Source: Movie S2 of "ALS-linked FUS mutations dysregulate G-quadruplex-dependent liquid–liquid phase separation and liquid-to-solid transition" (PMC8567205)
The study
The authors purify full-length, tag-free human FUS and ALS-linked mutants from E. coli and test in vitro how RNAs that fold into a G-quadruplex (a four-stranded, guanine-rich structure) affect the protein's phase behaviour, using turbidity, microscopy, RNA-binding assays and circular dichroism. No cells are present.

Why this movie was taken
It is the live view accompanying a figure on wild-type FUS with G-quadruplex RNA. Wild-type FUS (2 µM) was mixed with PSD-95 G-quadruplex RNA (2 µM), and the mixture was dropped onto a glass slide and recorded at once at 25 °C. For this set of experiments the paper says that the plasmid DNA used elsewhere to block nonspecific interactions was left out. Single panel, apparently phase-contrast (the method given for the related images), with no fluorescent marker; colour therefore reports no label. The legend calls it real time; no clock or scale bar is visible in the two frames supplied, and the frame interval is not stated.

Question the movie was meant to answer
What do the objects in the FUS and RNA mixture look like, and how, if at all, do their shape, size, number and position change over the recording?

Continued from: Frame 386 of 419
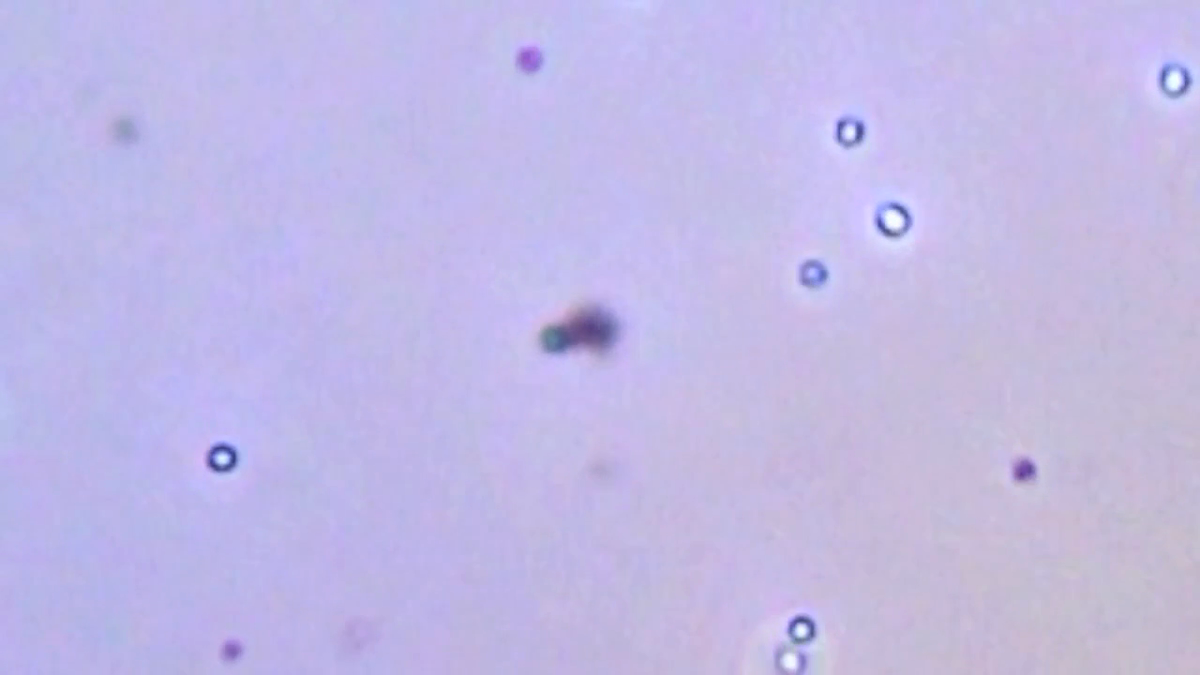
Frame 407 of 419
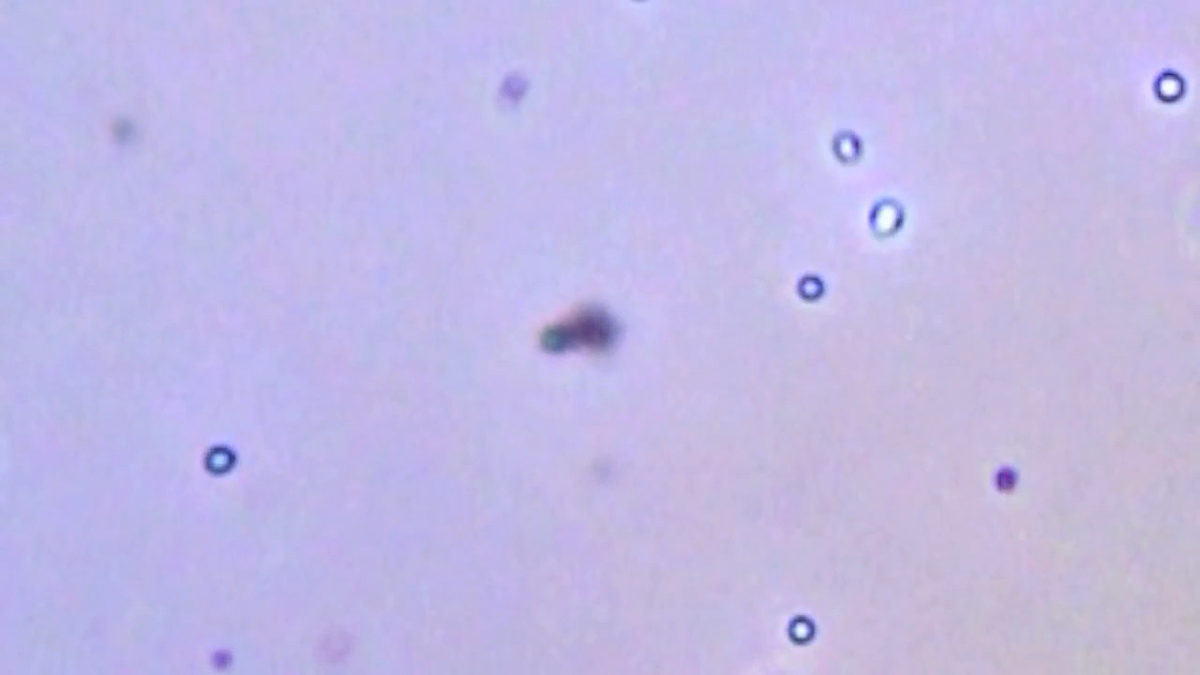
The formerly slow ring on the glass is now losing its bright centre, with no other body touching it. Its centre has fallen to about the brightness of the buffer, its outline has become slightly oval and its footprint has grown by nearly a fifth since it began to slip. The other stuck ring keeps its bright core and round shape, so a focus shift of the whole field is excluded. The change resembles the early darkening of the ring at the dark body, which suggests that a droplet on glass can spread or harden there by itself.

The joined ring and dark body stay fixed as one lobed aggregate.

The haloed body has left the field, leaving the stuck ring round, unmoved and the same size. This completes the passage seen earlier: no lasting bond formed and no visible material was transferred.

The free bodies keep drifting as separate units. The two smaller upper rings sank about half a width, while the bright ring between them shifted only slightly sideways, as expected from Brownian motion or uneven flow rather than mutual attraction. The compact dark body paled and recovered while moving almost one width. As it recovered, the dark body near the top paled and the two rings above became oval. Smear or compression fits these sudden changes better than dissolution or deformation.

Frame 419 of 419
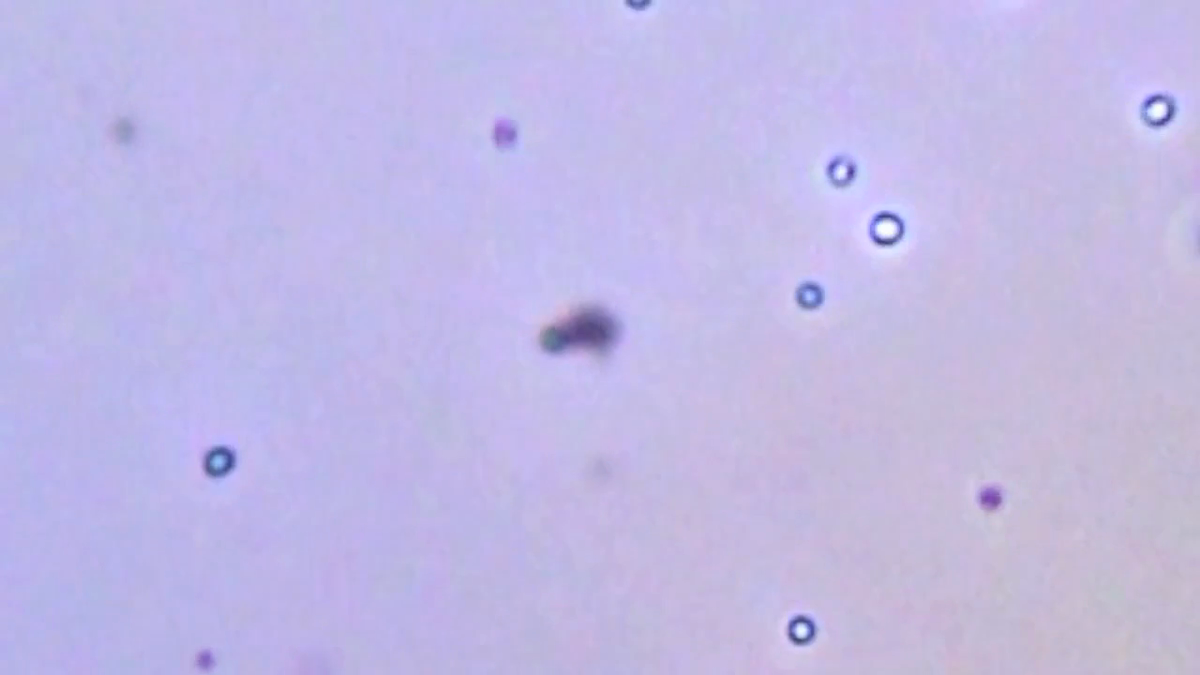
The recording ends with two outcomes: most FUS-RNA bodies are still separate and carried by the drop, while bodies that stopped on a surface are changing. The ring at the dark body is now a dark lobe joined by a neck, making a larger, unrounded aggregate. The formerly slow ring's centre has become darker than the buffer, and it is clearly oval, about a fifth larger in footprint than before. The other stuck ring remains round and bright-centred, so attachment does not trigger the change at one fixed time.

Among the free bodies, the topmost ring moved nearly one width down and sideways and its neighbour slightly less, while the bright ring and the one below it sank only about a third. That narrowed one gap without contact. The dark body near the top travelled farthest and regained its contrast, and the bright oval ring is round again, so neither had dissolved or deformed. A ring is drifting in as a faint body leaves.

Over the whole movie, round outlines and lens-like centres suit droplets shaped by surface tension. One droplet met an aggregate, stopped, darkened and joined it without rounding up, which suggests passage from a liquid-like to a more solid state. Spreading on the glass remains possible, because fluidity was never measured. The RNA's role cannot be judged without a control.

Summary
FUS contacts itself and RNA through many weak bonds, so a G-quadruplex RNA that engages several FUS molecules could help it condense. Compact bodies are already present at frame 1; the movie shows no assembly. Most stay separate and are carried by a weak flow plus Brownian motion, generally faster when out of focus, probably farther from the glass.

The main event is a droplet joining an aggregate. One ring reached the central dark body by frame 58, crept round its edge at close range while similar rings drifted several widths, and stopped near frame 270. From about frame 274 its bright centre dimmed, became darker than buffer by frame 285 and was almost uniformly dark by about 345. The strip between them deepened from about half to over nine-tenths of the dark body's darkness, leaving one lobed aggregate. A second ring, still on the glass from about frame 97, slipped after frame 370, lost its bright centre and turned oval by frame 419. A third stayed fixed and bright throughout. An apparent fusion at frame 370 was a passage, since both bodies reappeared by frame 386.

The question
The objects are mostly small, round, lens-like rings or dark bodies, without a network. Free bodies change little: brief elongation mostly followed their paths and reversed, so it is probably smear, and number changed through bodies entering, leaving or shifting focus. Attached bodies do change. The ring at the dark body darkened and joined it to make a larger aggregate, as the legend also states, and the slow ring darkened and spread by about a fifth. The same happens in the companion recordings: an attached ring in Movie S1 darkens and more than doubles its footprint, and neighbouring droplets in Movie S3 darken and join. This suits a liquid-to-solid transition, but wetting of glass is not excluded, and the RNA's role needs an RNA-free control.

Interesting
1. The joined pair did not round up. At least one partner is probably solid, gel-like or pinned; confidence is moderate. Photobleaching recovery in the lobe, before and after darkening, would test hardening.

2. The slow ring darkened with nothing visible touching it, so an aggregate may not be needed. Glass may trigger the change. In other work FUS droplets matured over days to months, starting at their surface, and RNA binding prevented it (PMC11288893), so a change within one real-time recording points to surface-driven collapse or wetting; this is a guess. Passivated against bare glass, with side views, would decide.

3. The ring lingered at the dark body for about 200 frames before stopping. Weak, rolling adhesion is likely, slow flow near the glass possible. Optical tweezers pressing a droplet onto an aggregate, with labelled FUS and RNA, would measure the attraction and show mixing.

